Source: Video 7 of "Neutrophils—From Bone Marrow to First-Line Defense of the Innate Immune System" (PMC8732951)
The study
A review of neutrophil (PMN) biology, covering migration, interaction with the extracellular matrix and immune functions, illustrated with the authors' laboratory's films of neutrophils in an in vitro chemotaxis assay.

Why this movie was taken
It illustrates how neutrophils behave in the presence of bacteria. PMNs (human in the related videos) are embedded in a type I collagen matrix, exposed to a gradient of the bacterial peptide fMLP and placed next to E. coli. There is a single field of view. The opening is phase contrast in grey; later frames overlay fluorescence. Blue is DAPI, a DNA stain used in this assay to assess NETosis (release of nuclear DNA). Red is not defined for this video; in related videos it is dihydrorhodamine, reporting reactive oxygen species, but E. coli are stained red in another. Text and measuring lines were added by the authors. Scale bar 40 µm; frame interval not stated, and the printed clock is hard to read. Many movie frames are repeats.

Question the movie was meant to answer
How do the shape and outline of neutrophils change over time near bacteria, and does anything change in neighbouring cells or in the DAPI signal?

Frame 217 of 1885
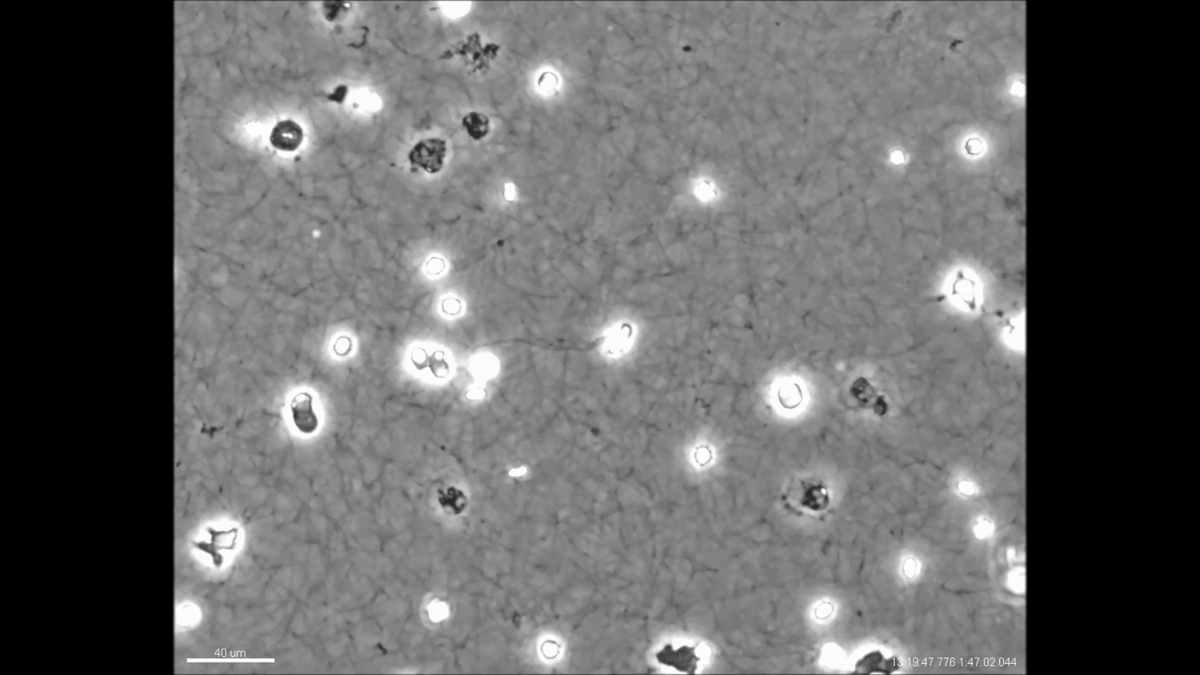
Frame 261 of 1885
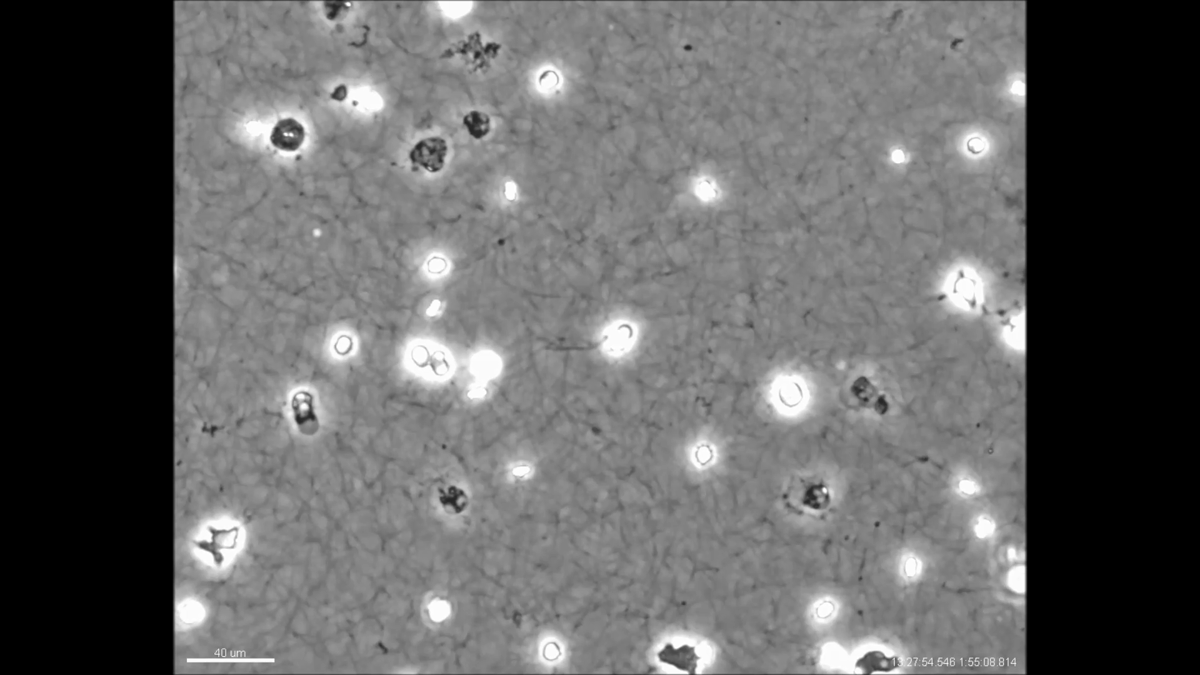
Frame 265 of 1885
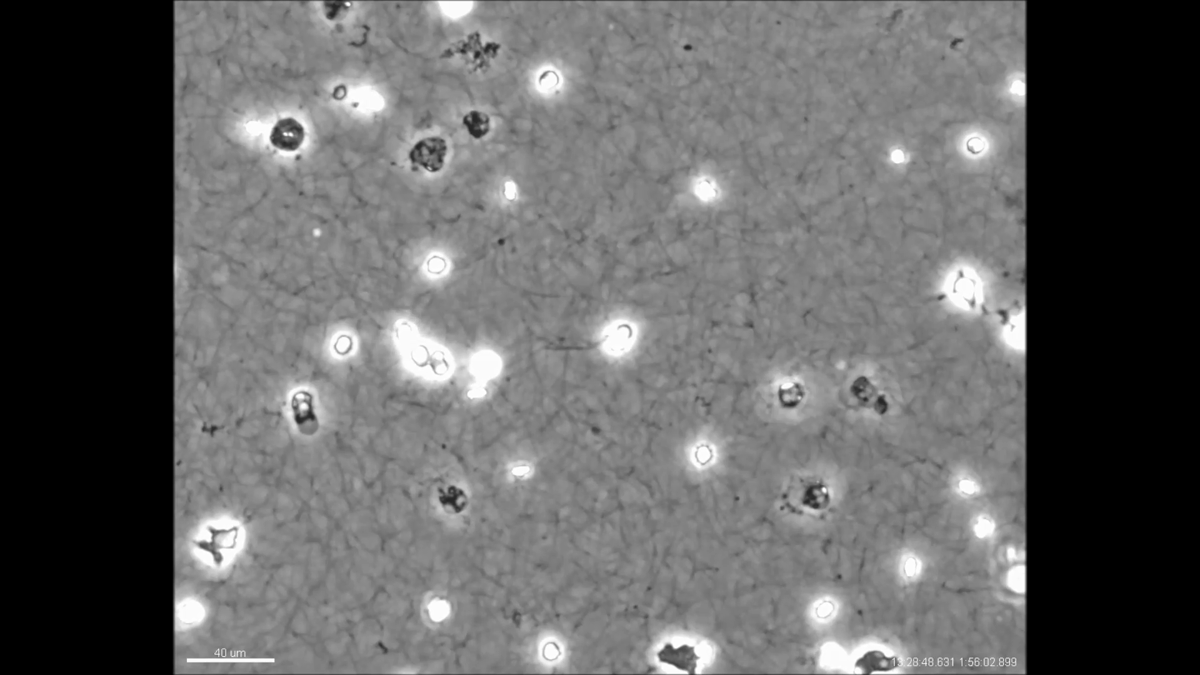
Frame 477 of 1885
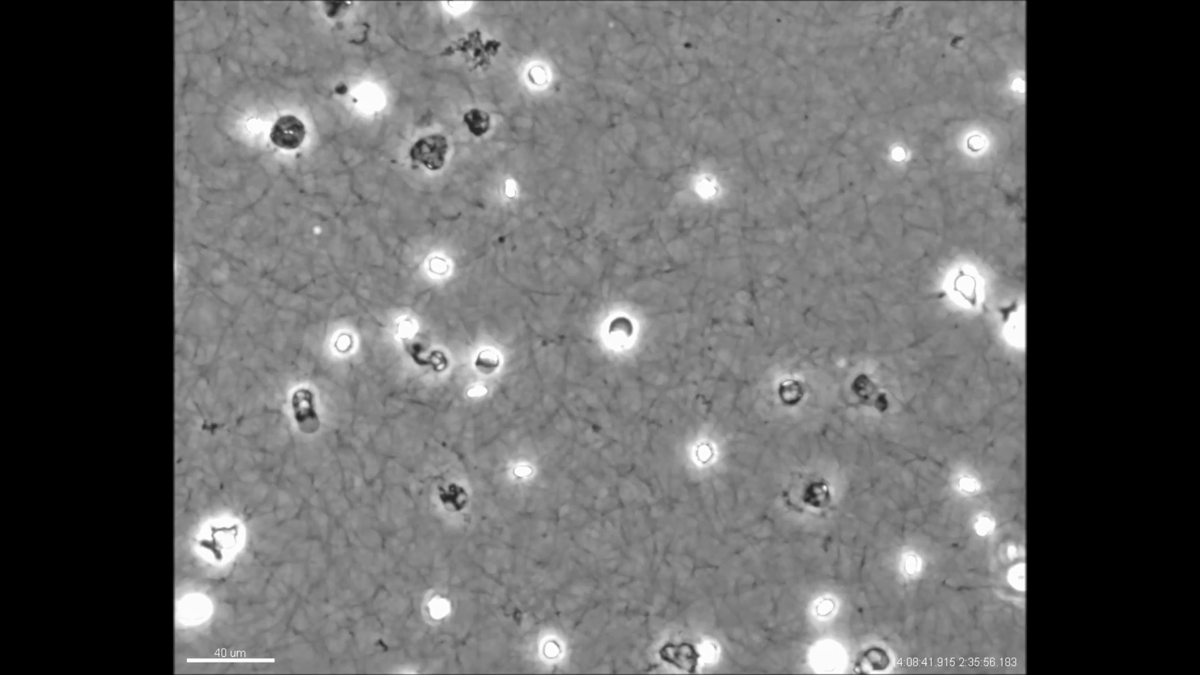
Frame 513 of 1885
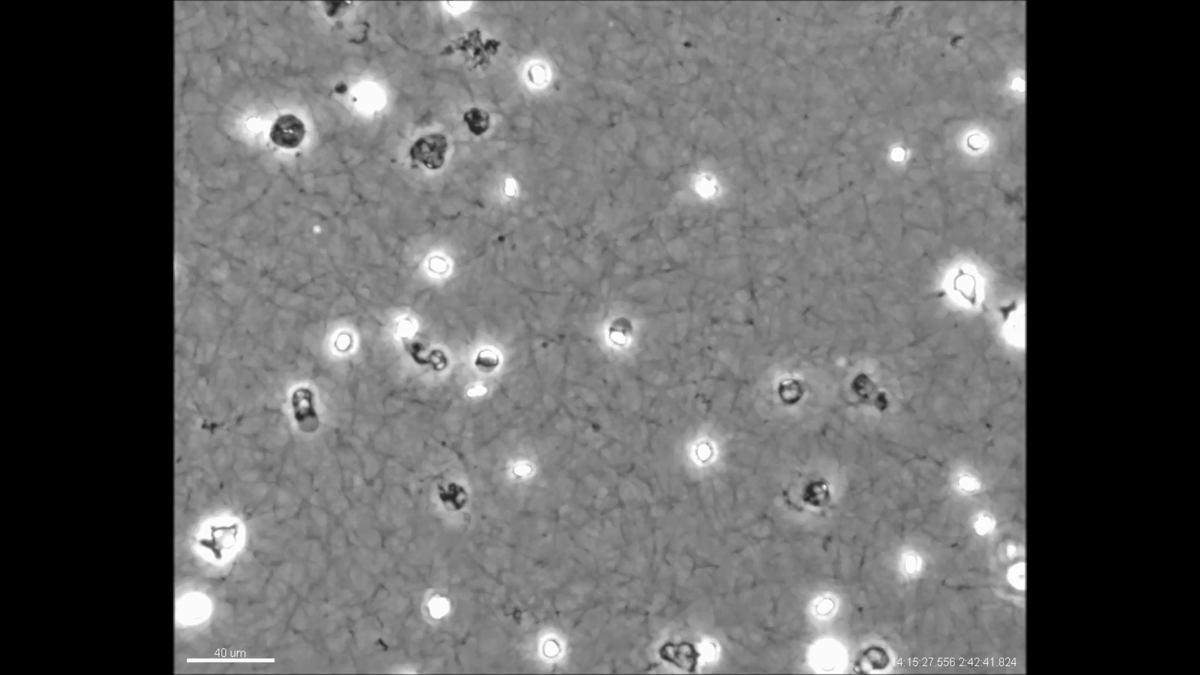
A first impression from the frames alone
DNA-free strands from separate bright bodies share one main direction. Seen: long strands from the central cell and from the pair near the aggregate run mainly the same way. They lack visible DAPI and grow outward from the body, and many loosely held round bodies drift in the same direction early on. The pair grows faster (about 40 µm in 1.8 min) than the central cell (about 9 µm/min). Known: neutrophils can make long DNA-free cytonemes, and flow can draw membrane tethers. Inference: a shared external vector, either slow interstitial flow or the chemoattractant gradient, may orient the strands. A programme confined to each cell would not predict a common direction. The pair also has short processes on the opposite side, so the bias is not absolute.

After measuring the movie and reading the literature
Three cells' long threads run the same way
In one film, all three bright bodies seen to throw out long thin threads sent the main bundle leftward, but the sideways slip of loose bodies offered as a sign of a current was one brief jump about ten minutes before the threads began, so the cause of the shared direction is untested.

The tests that would settle this are absent: the film has no inert tracer, no stated gradient direction and no membrane label. The only flow proxy available speaks against continuing flow.

What is seen is modest. Three bright round bodies in one collagen field put out long thin threads, and the main bundle of all three runs to the left. Two were measured: the central bundle lies about 1-12 degrees from horizontal, the pair's within about 6. The third, beside the lobed cell, was judged by eye. The pair also bears short knobs on its right. Printed clocks show that the early and late views of the central thread are one event, so N is three bodies, not more. Chance agreement is about 0.08 for the measured bodies and about 0.007 with the third, post hoc.

Some behaviour looks passive. The central threads appear as bulb-ended pieces and hairpins that straighten and thin. The pair's thread meets another cell, is folded round its DNA cloud, and strands lie beyond that cell. The paper suggests the touched cell makes its own cytonemes; a single thread passing by would look alike. Neither is proved.

The drift argument fails on timing. Seven of seven loose bodies moved left relative to the gel, by up to 8 micrometres, but mostly in one image step near 12:34. While the central thread grows, from about 12:45, they move at most about 0.4 micrometre along that axis. DNA halos are offset left in four cells and right in two. A weak flow that moves threads but not trapped bodies remains possible. The reported speed difference is not supported: the central tip starts near 22 micrometres per minute and slows, the pair averages about 20.

The chemical gradient is an equal concern. A related protocol from the laboratory puts fMLP in the left reservoir, and Video 4 shows channel walls left and right. If Video 7 shares that orientation, threads point towards the attractant, and reservoir-to-reservoir flow would share the axis. No strands were seen in sampled frames of five other films, so the direction could not be tested again.

The source paper reports these cytonemes, up to 110 micrometres, without direction in the passages read. Cytonemes reaching 100 micrometres were already known. No DAPI is visible in the threads, but the display is thresholded; the third body turns blue at the end, the central one does not. What is left as new is a shared direction in three of three bodies in one field, cause unknown.

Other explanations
(1) Active protrusion towards fMLP, about 25%. For: a related protocol of the laboratory puts fMLP in the left reservoir (PMC8589351), and Video 4 shows channel walls left and right. Against: Video 7's orientation is not stated; emitters are round and non-crawling; folding looks passive. Gradient and any reservoir-to-reservoir flow would share this axis, so they are confounded. (2) Chance or a shared local trigger among three bodies, about 25%. For: n=3, chosen after the fact; the third body's strands appear as the central strand arrives; measured bodies alone give p about 0.08. Against: all three agree. (3) Guidance by collagen fibres, about 7%: strands cross a mesh running in many directions by eye; fibre orientation not measured. (4) Stage or gel drift, about 3%: gel shift is at most a few pixels over the strand events. The early step of loose bodies is real relative to the gel; a handling or fluid disturbance is inferred only.

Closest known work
Nearest: PMC3736131 (opened, passages): human neutrophil cytonemes capture bacteria up to 100 um away, several at once, and adapt to the position of motile bacteria. Same structure, length and bacterial setting. Left as new: only that main bundles of 3 of 3 bodies in one gel field share a direction, cause unknown. PMC8230032 (opened, passages): force- or flow-pulled tethers, about 200 nm wide and up to about 20 um, form in seconds; cytonemes form without flow over minutes. Differs: no gel or gradient. PMC7014225 (opened, passages): cytonemes versus NETs; no alignment result in the passages returned. PMC5504967 (opened, passages): cytonemes under cytochalasin D; no direction result returned. PMC8589351 (opened, passages): the assay, fMLP on left; strands not found. Not opened: PMC4928115 (rolling tethers 2-30 um, abstract), PMC7448108 (assay).

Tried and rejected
Continuous drift as evidence of flow: rejected; a check registers the 2-6 um step at 1173 but almost no x motion during growth. Late replay as a replicate: rejected by clocks. Faster growth of the pair: not supported. DNA halos as flow tracers: 4 left, 2 right, halos only a few micrometres, weak. Kymographs: spoiled by cells and halos, not used. Automatic tracking of all blobs: includes halo edges of crawling cells, pooled statistics not used. Fixed-box DAPI reading of the central body: box missed the body, withdrawn; the global component search is used. Literature searches for flow-aligned neutrophil strands in gels found none, titles and abstracts only.

